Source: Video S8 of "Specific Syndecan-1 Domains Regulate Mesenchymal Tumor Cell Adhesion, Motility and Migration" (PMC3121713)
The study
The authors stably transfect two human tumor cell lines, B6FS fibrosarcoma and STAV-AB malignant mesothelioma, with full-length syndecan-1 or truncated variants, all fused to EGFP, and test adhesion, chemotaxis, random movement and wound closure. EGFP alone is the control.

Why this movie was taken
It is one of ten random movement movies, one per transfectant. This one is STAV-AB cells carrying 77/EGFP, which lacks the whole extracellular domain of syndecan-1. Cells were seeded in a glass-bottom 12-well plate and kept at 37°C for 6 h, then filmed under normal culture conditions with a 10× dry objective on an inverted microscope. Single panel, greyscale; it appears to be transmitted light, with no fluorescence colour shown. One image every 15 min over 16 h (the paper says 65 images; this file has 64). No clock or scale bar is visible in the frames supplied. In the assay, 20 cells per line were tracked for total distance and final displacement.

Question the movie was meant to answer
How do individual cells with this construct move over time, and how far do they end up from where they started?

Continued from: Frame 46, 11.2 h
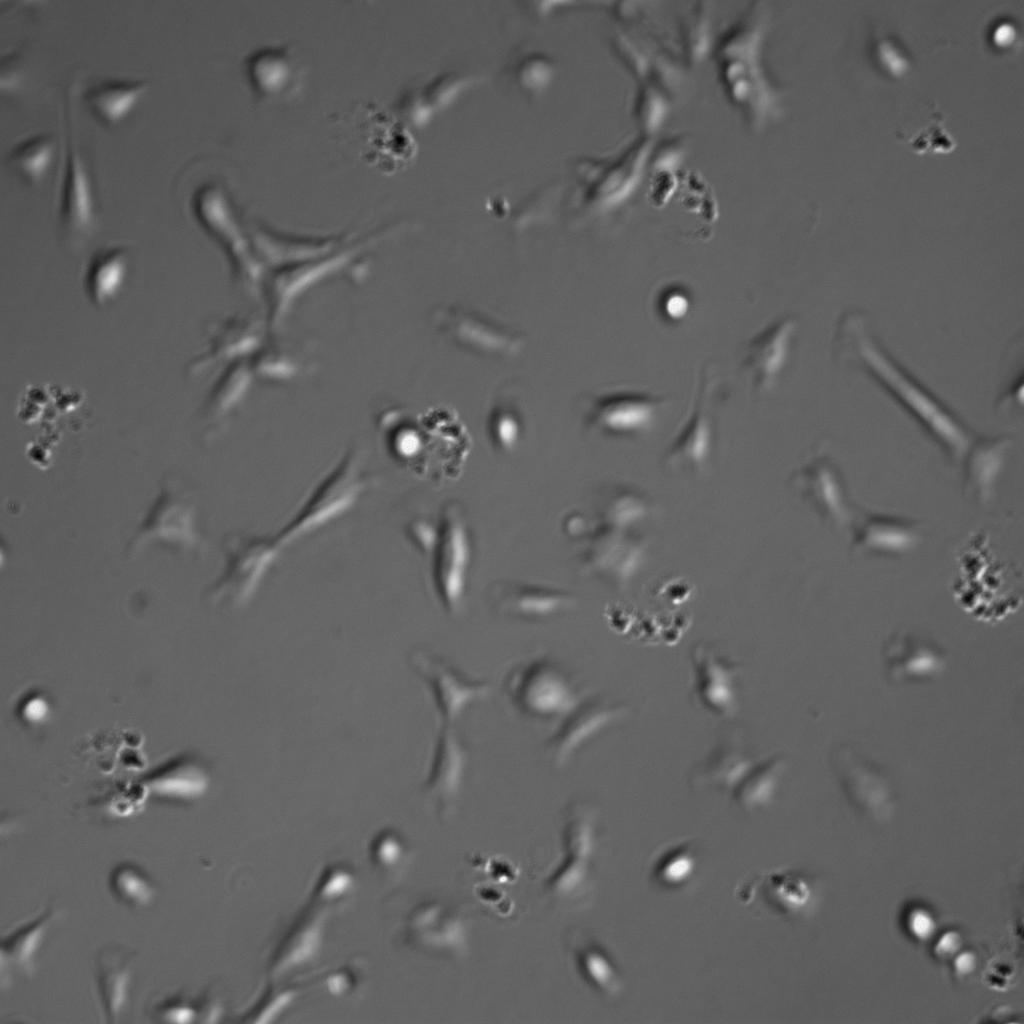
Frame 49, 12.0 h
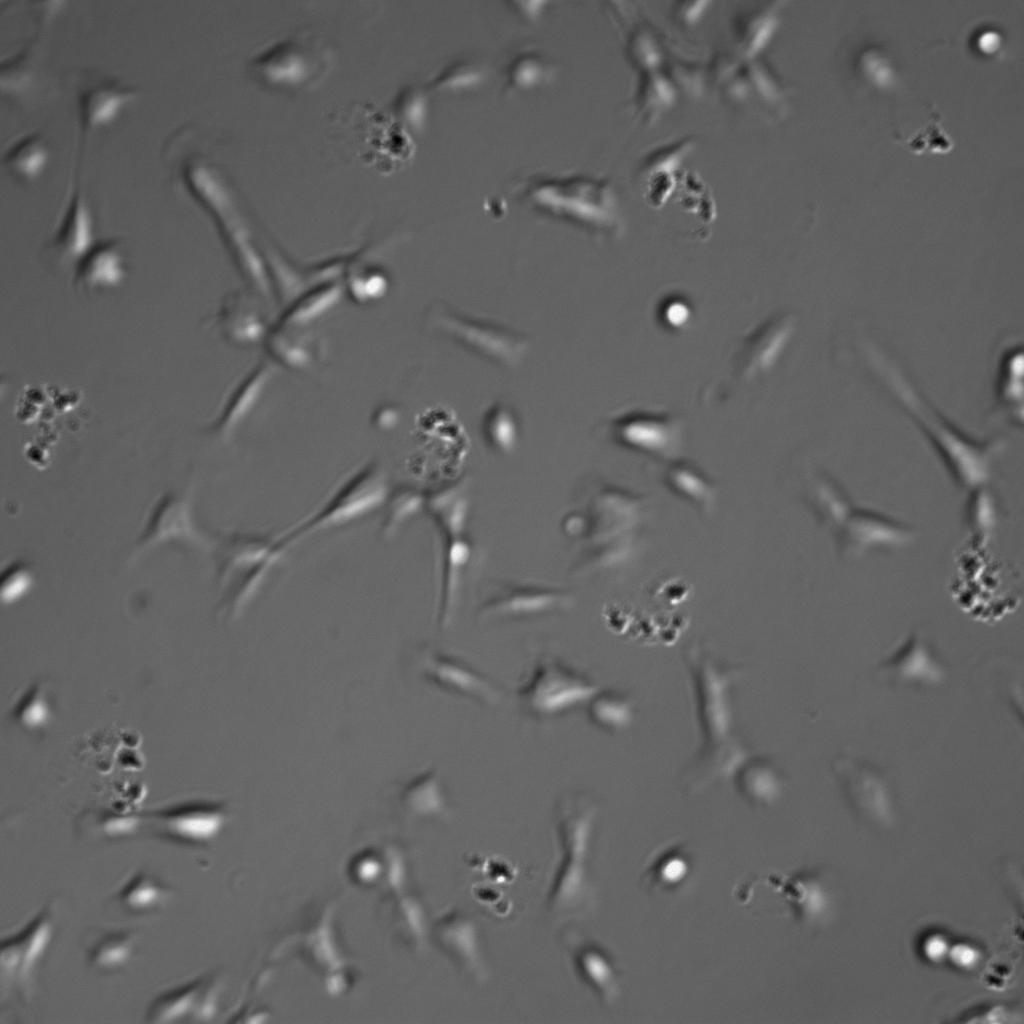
The cells keep swapping grips, and one polarity reverses. The long right-hand cell's fan, the fixed end until now, narrows to a thin tail as the bulk shifts to the opposite end and the neighbour there elongates away from it. The former front is probably becoming the rear.

The upper-network cell extends away from its strand, then loses the main link by 12.0 h and shortens near its advanced position, so here release leaves net displacement. The leader also advances and straightens behind its thin lamella.

The spindle below the central debris fans out at one end, drawing a thin tail behind it. The small cell beside it meets the left-central spindle, which extends toward it.

The follower's rounded body leaves the debris and is probably the source of both bright bodies on the leader's group at 11.8 h. It had been round for over an hour, each body is distinctly smaller than it, and no other nearby sphere goes missing. Division is the better reading, but the move of about four cell widths in one step suggests floating and leaves identity unproven.

The lower-right pair of bodies becomes a single body by 11.8 h, weakening the division reading. The lower-centre pair parts.

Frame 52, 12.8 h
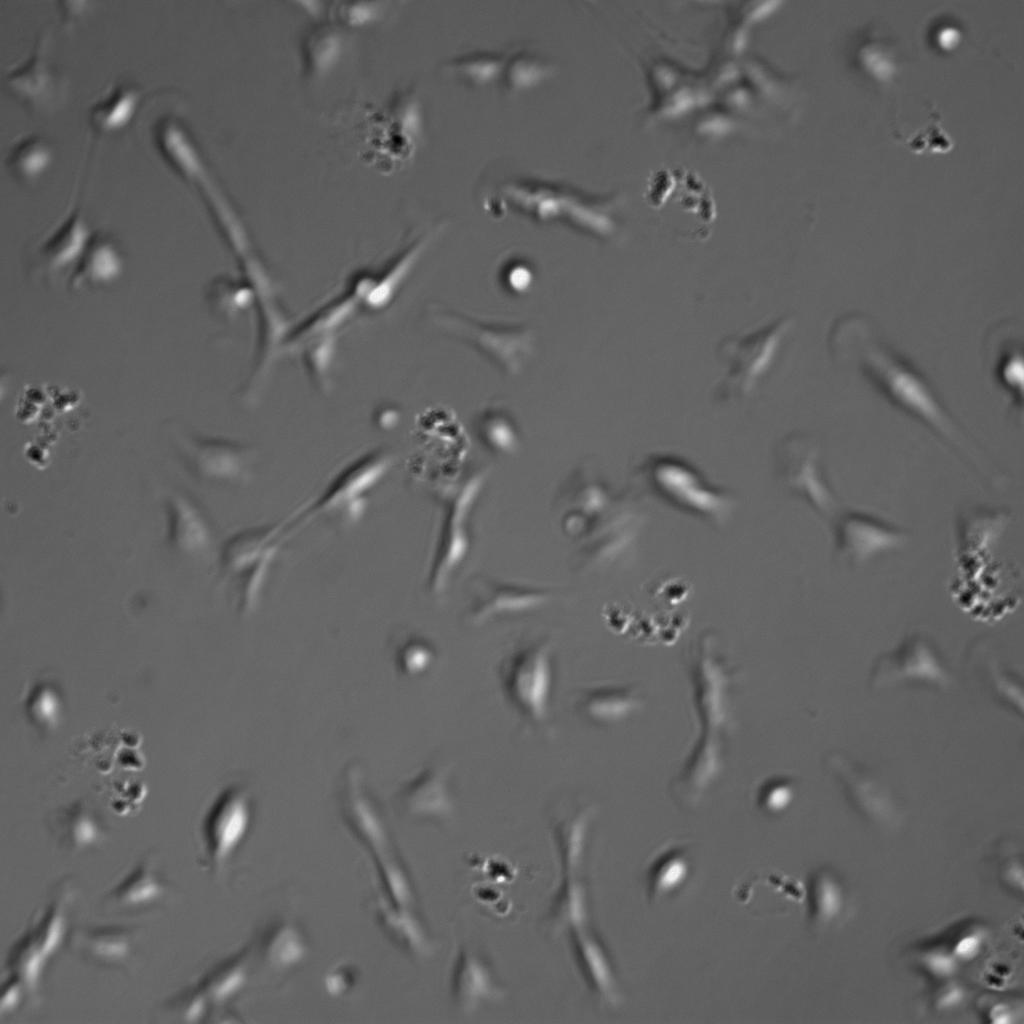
The long right-hand cell now turns stored stretch into displacement. Its upper-left lamella reopens by 12.2 h, its lower end releases from the neighbour by 12.5 h, and its body then follows the fan, trailing a thin tail. The polarity reversal I proposed at 12.0 h was therefore only transient.

Elsewhere, release again ends in recoil. The lower-centre cells link into a chain by 12.5 h, then part within one step; the left member rounds up and the middle one contracts and turns. The joined pair by the lower-left debris separates in the same step. The small cell below the central debris loses its arm to one spindle and shortens against the other.

The spindle beneath the leader's group probably releases and rounds by 12.2 h, then flattens by 12.8 h, while the leader still advances.

One refractile sphere jumps many diameters leftward between 12.2 and 12.5 h past nearly still debris, which fits floating, not crawling.

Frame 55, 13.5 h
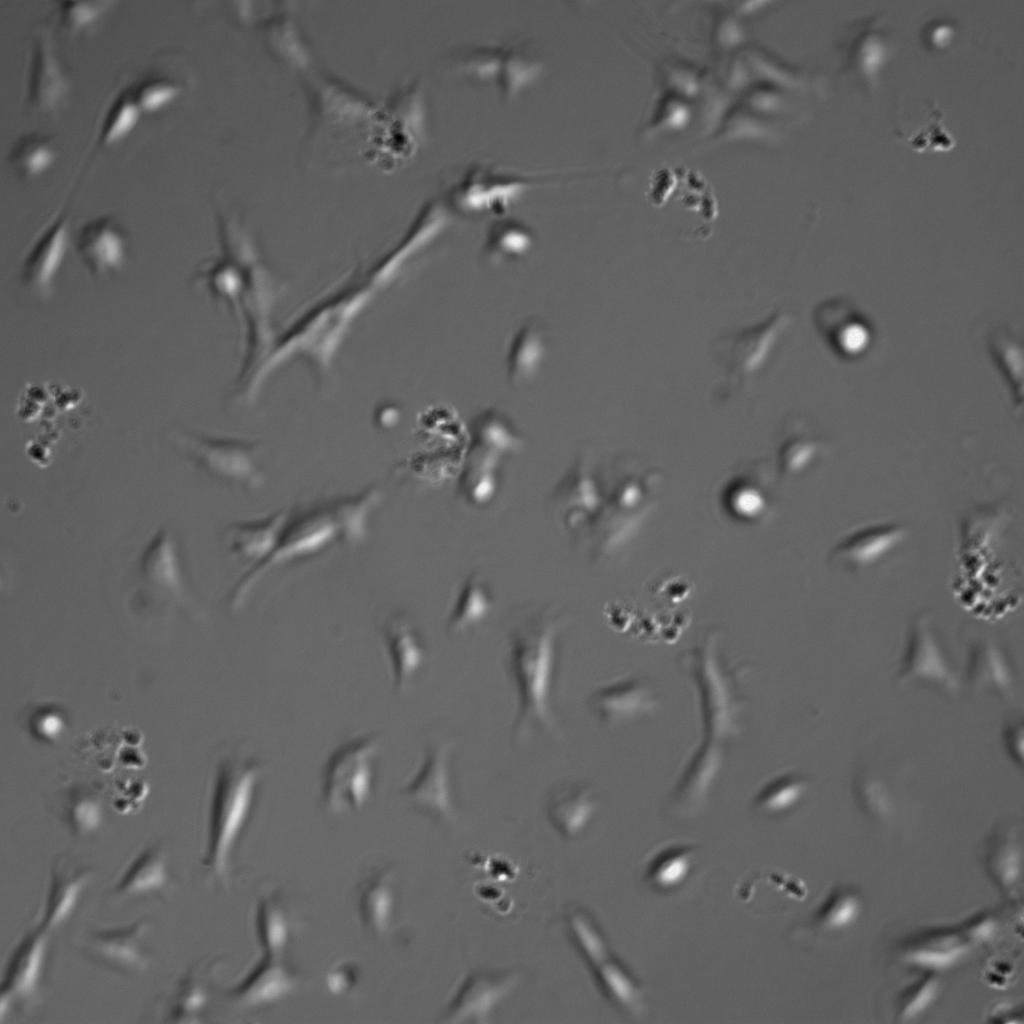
Long, stretched cells now give way together, and several links fail in the single step after 13.2 h. The leader's front reaches the upper-left cell by 13.2 h. By 13.5 h its long shaft is gone, with one body beside that cell and a shorter one left at the old group. It probably snapped forward off its rear partner, so I would revise the "single long leader" to two cells in line. Both lower-centre chains part in the same step.

The right-hand cell shortens its tail, then rounds up where its fan had been by 13.2 h. Its displacement is kept, though its polarity is lost; mitotic rounding is an alternative. In the same step a pale, linked pair below it parts, and one member shortens sharply. Beside them, the bright elongated body broadens, then is replaced by a sphere. A sphere had come to lie against a small spindle there at 12.5 h, so this was two overlapping cells separating again, not a division.

Grip also returns quickly: the left-central spindle rounds at 13.0 h and re-extends within 30 minutes. The upper group's arm meets the cell above, which has compacted leftward, trailing a thin tail. Beside the upper debris, another cell spreads a broad lamella.

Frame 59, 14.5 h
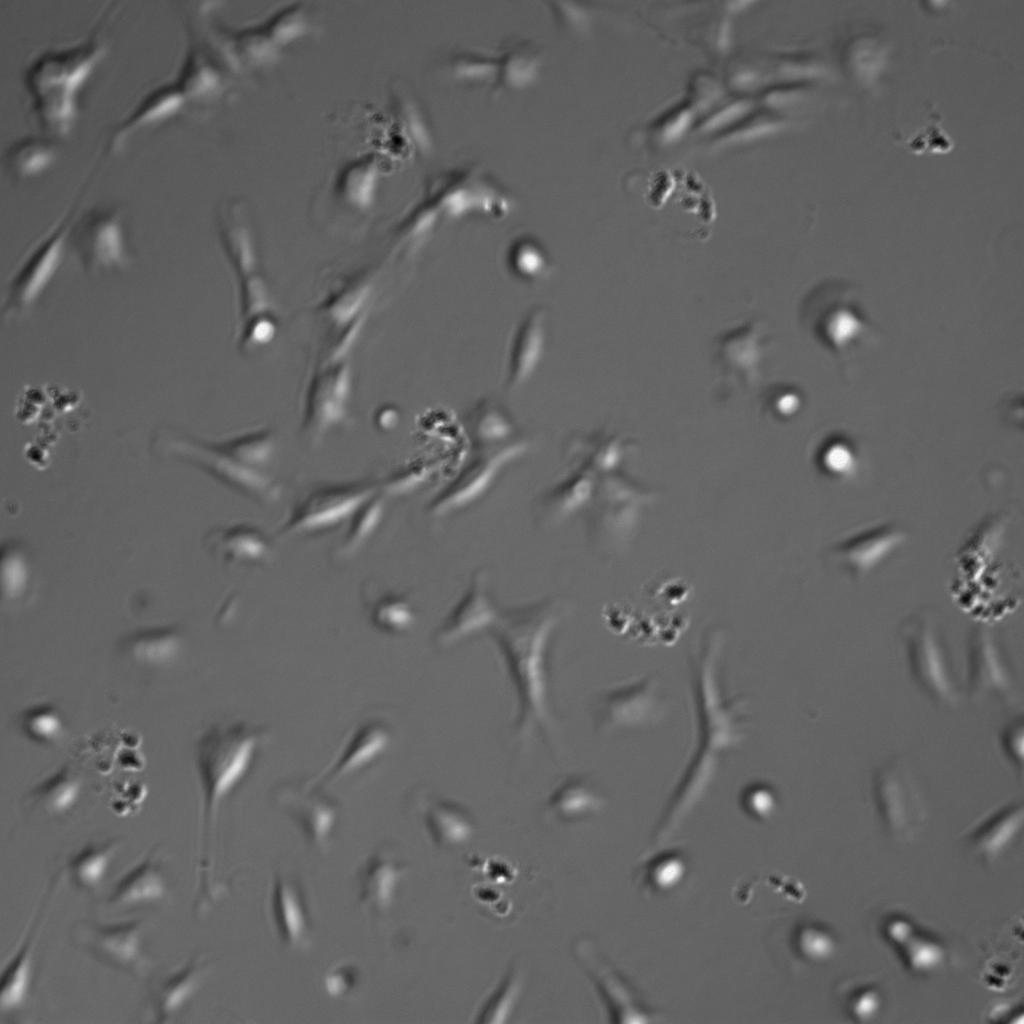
The upper chain, now a line of cells pulling on one another, fails from its ends inward. The bright cell at its top loses its thin rightward tail by 13.8 h and rounds up briefly. After 14.0 h the opposite end releases: one cell bunches back along the chain, while a compact body, probably another member, appears beside the left spindle and elongates against it by 14.5 h. The remaining cells thin between their grips as one spreads downward.

Nearby, the left-central spindle reaches the central debris, its old tail breaking to leave a small remnant that stays put. The cell on the upper debris loses its upper link by 13.8 h, then moves off behind a curved lamella, so release there precedes directional crawling. A lower-left spindle broadens upward while its tail tip holds, gaining mostly length.

At the right, a sphere and its neighbour merge, then reappear as two spheres: overlap, not division. The lower-right group breaks up and several cells round.

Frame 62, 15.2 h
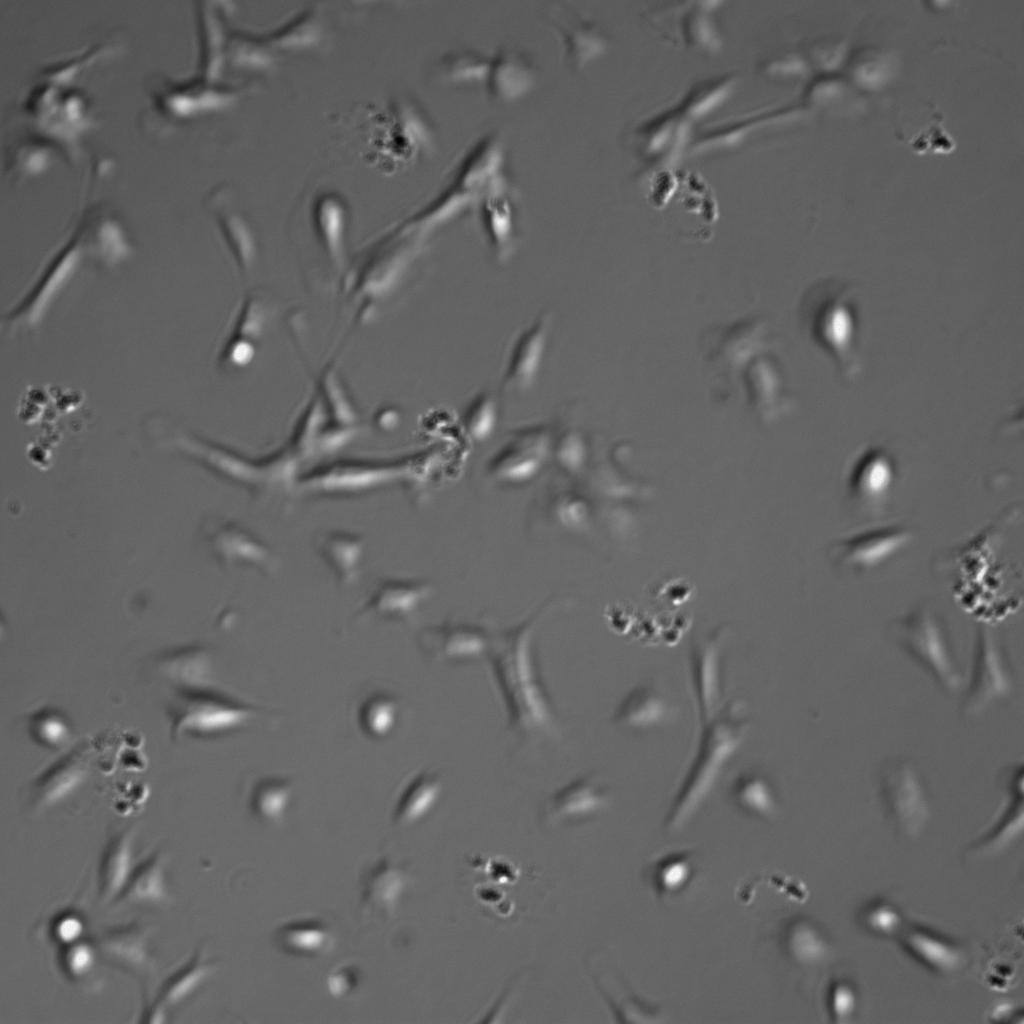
The upper chain regains grip at both ends and becomes a tensioned bridge, so its failure at 14.5 h was only partial. Its lower members descend and join the left-central spindles by 15.0 h, while its upper part straightens. Between them the link thins to threads. The sphere beside its top elongates toward it by 14.8 h, then joins it within one step, probably crawling or pulled.

The cell leaving the upper debris narrows into a teardrop tapering toward the chain, so its crawling behind the lamella was brief.

The lower-left spindle's tail thins to a thread and lets go by 15.2 h; its body shortens and turns sideways, with modest displacement. Nearby tailed cells also round up, and the top-left link snaps between 15.0 and 15.2 h.

At the right, one sphere flattens against its spread neighbour, showing it can still adhere. In the lower-left corner, a tailed cell rounds by 15.0 h; two bright bodies follow at 15.2 h. Division is possible, but so abrupt a change also fits a neighbour arriving.

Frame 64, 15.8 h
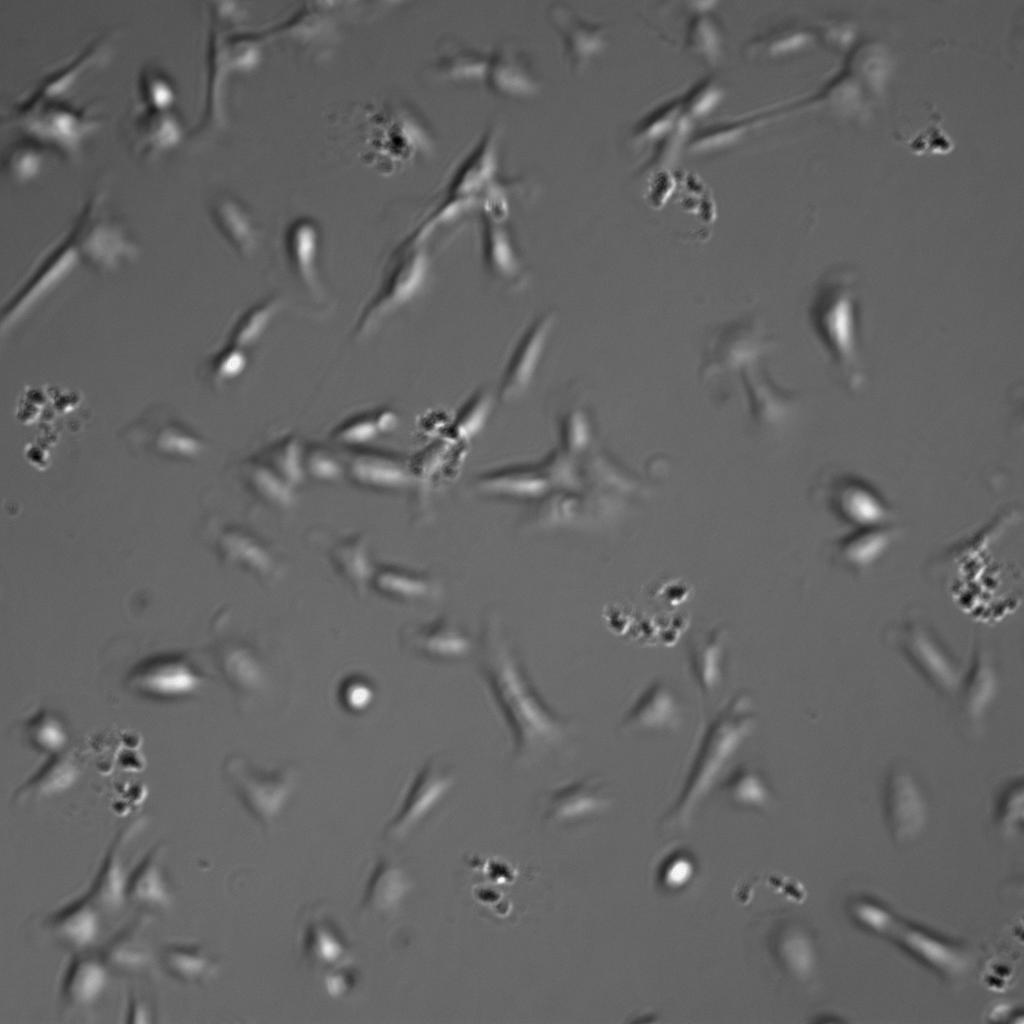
The bridge fails again, so its regained grip lasted about half an hour. At 15.5 h the left-central spindle has pulled off the junction and the spindle at the central debris has shortened toward its held end, while threads still run to the upper chain. By 15.8 h barely one faint strand remains: the chain's lower cell tapers to a free point and the junction has collapsed into compact bodies, as released tension would produce. The teardrop cell is now clear of the chain and moves away from it, tail trailing.

Adhesion returns elsewhere. The two bright lower-left bodies flatten and join neighbours within 15 minutes, compatible with respreading daughters but not proof. A compact cell nearby opens into a broad fan, and the group right of the central debris spreads.

To the end, cells move by repeated stretch, release and respreading, so path length probably exceeds displacement in many. This movie alone cannot attribute that to losing the ectodomain.

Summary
These mesothelioma cells move by protruding, gripping, contracting and releasing. How well those steps are timed against each other decides whether a cell travels or only stretches. Early on (0.2-3 h), many cells are compact and refractile, and links between cells repeatedly snap and recoil. The elongated central cell instead grips at both ends until about 4.5 h, then releases its fan and shifts. Its neighbour advances briefly while its tail stays anchored. The lower-left pair travels at 2.8-4.0 h, then breaks, and one member probably recoils to its anchored tail tip. At 5.5-6.8 h the spindle-shaped cell translocates, but by 8.8 h most of that gain is undone. At 6.8-8.0 h two cells crawl together behind a curved lamella, then separate. From about 8 h more cells flatten, elongate and join into chains. These chains repeatedly fail, notably at 10.5, 13.5 and 15.8 h, and released cells often respread.

One caution: the debris sharpens as the cells blur, so it lies in another plane, and apparent cell-debris contacts may be simple overlap. It moves with the plate, so it shows field drift: about two cell widths between 0.2 and 4.0 h, then almost none.

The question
Partly answered. Individual cells move in short bouts, with frequent reversal, stalling and recoil. In drift-corrected automatic tracks, a cell ends a typical 2 h stretch about one cell width from where it began, roughly half the distance it travelled; over 4 h the fraction is also about half. These are estimates: outline changes inflate path length, and only 35 tracks last 4 h or more because cells merge, leave or jump too far between images. The spindle-shaped cell shows the pattern best: it advances at 5.5-6.8 h and retracts at 7.2-8.8 h. Net displacement does occur: the central cell gains about five cell widths between 4.2 and 6.8 h, and the right-hand cell gains ground at 12.2-13.5 h. How far most cells end up over 16 h is not established, and there is no scale bar.

In other work, raising syndecan-1 in mesothelioma cells slows migration and strengthens adhesion (PMC3867677). This movie cannot show whether losing the ectodomain changes that. Another movie of the series, whose construct is not stated, gives similar path and displacement ratios with the same tracking, so stop-and-go movement need not reflect this construct.

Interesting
1. Rear release may limit travel. Thin tails stay anchored while bodies advance (1.0-2.0, 3.5, 5.5-6.8 h), so cells gain length first. I am fairly confident of the pattern, not its cause. Imaging paxillin and EGFP by TIRF, perturbing myosin II and comparing constructs would test it.

2. Tensioned links may steer or undo migration. Chains form, thin and collapse, with bodies drawing back on one or both sides (10.5, 13.5, 15.8 h). Occasionally release carries a cell forward instead (9.2 h). Recoil is well supported; whether links are true junctions, retraction fibres or overlap is unknown. Laser-cutting links, staining cadherins and comparing sparse cultures would help.

3. Cells become more elongated and connected at similar focus: objects at least twice as long as wide rise from about 16% before 1.8 h to about 41% after 12 h. The other movie tracked shows a similar rise from 4 h, so this probably reflects slow adhesion, matrix deposition or recovery from transfer rather than this construct alone. I am fairly confident of the trend; linked cells can count as one object, and 0.0 h has different focus. Scoring spreading with a membrane dye, on bare and fibronectin-coated glass and after a longer settling period, would separate these.

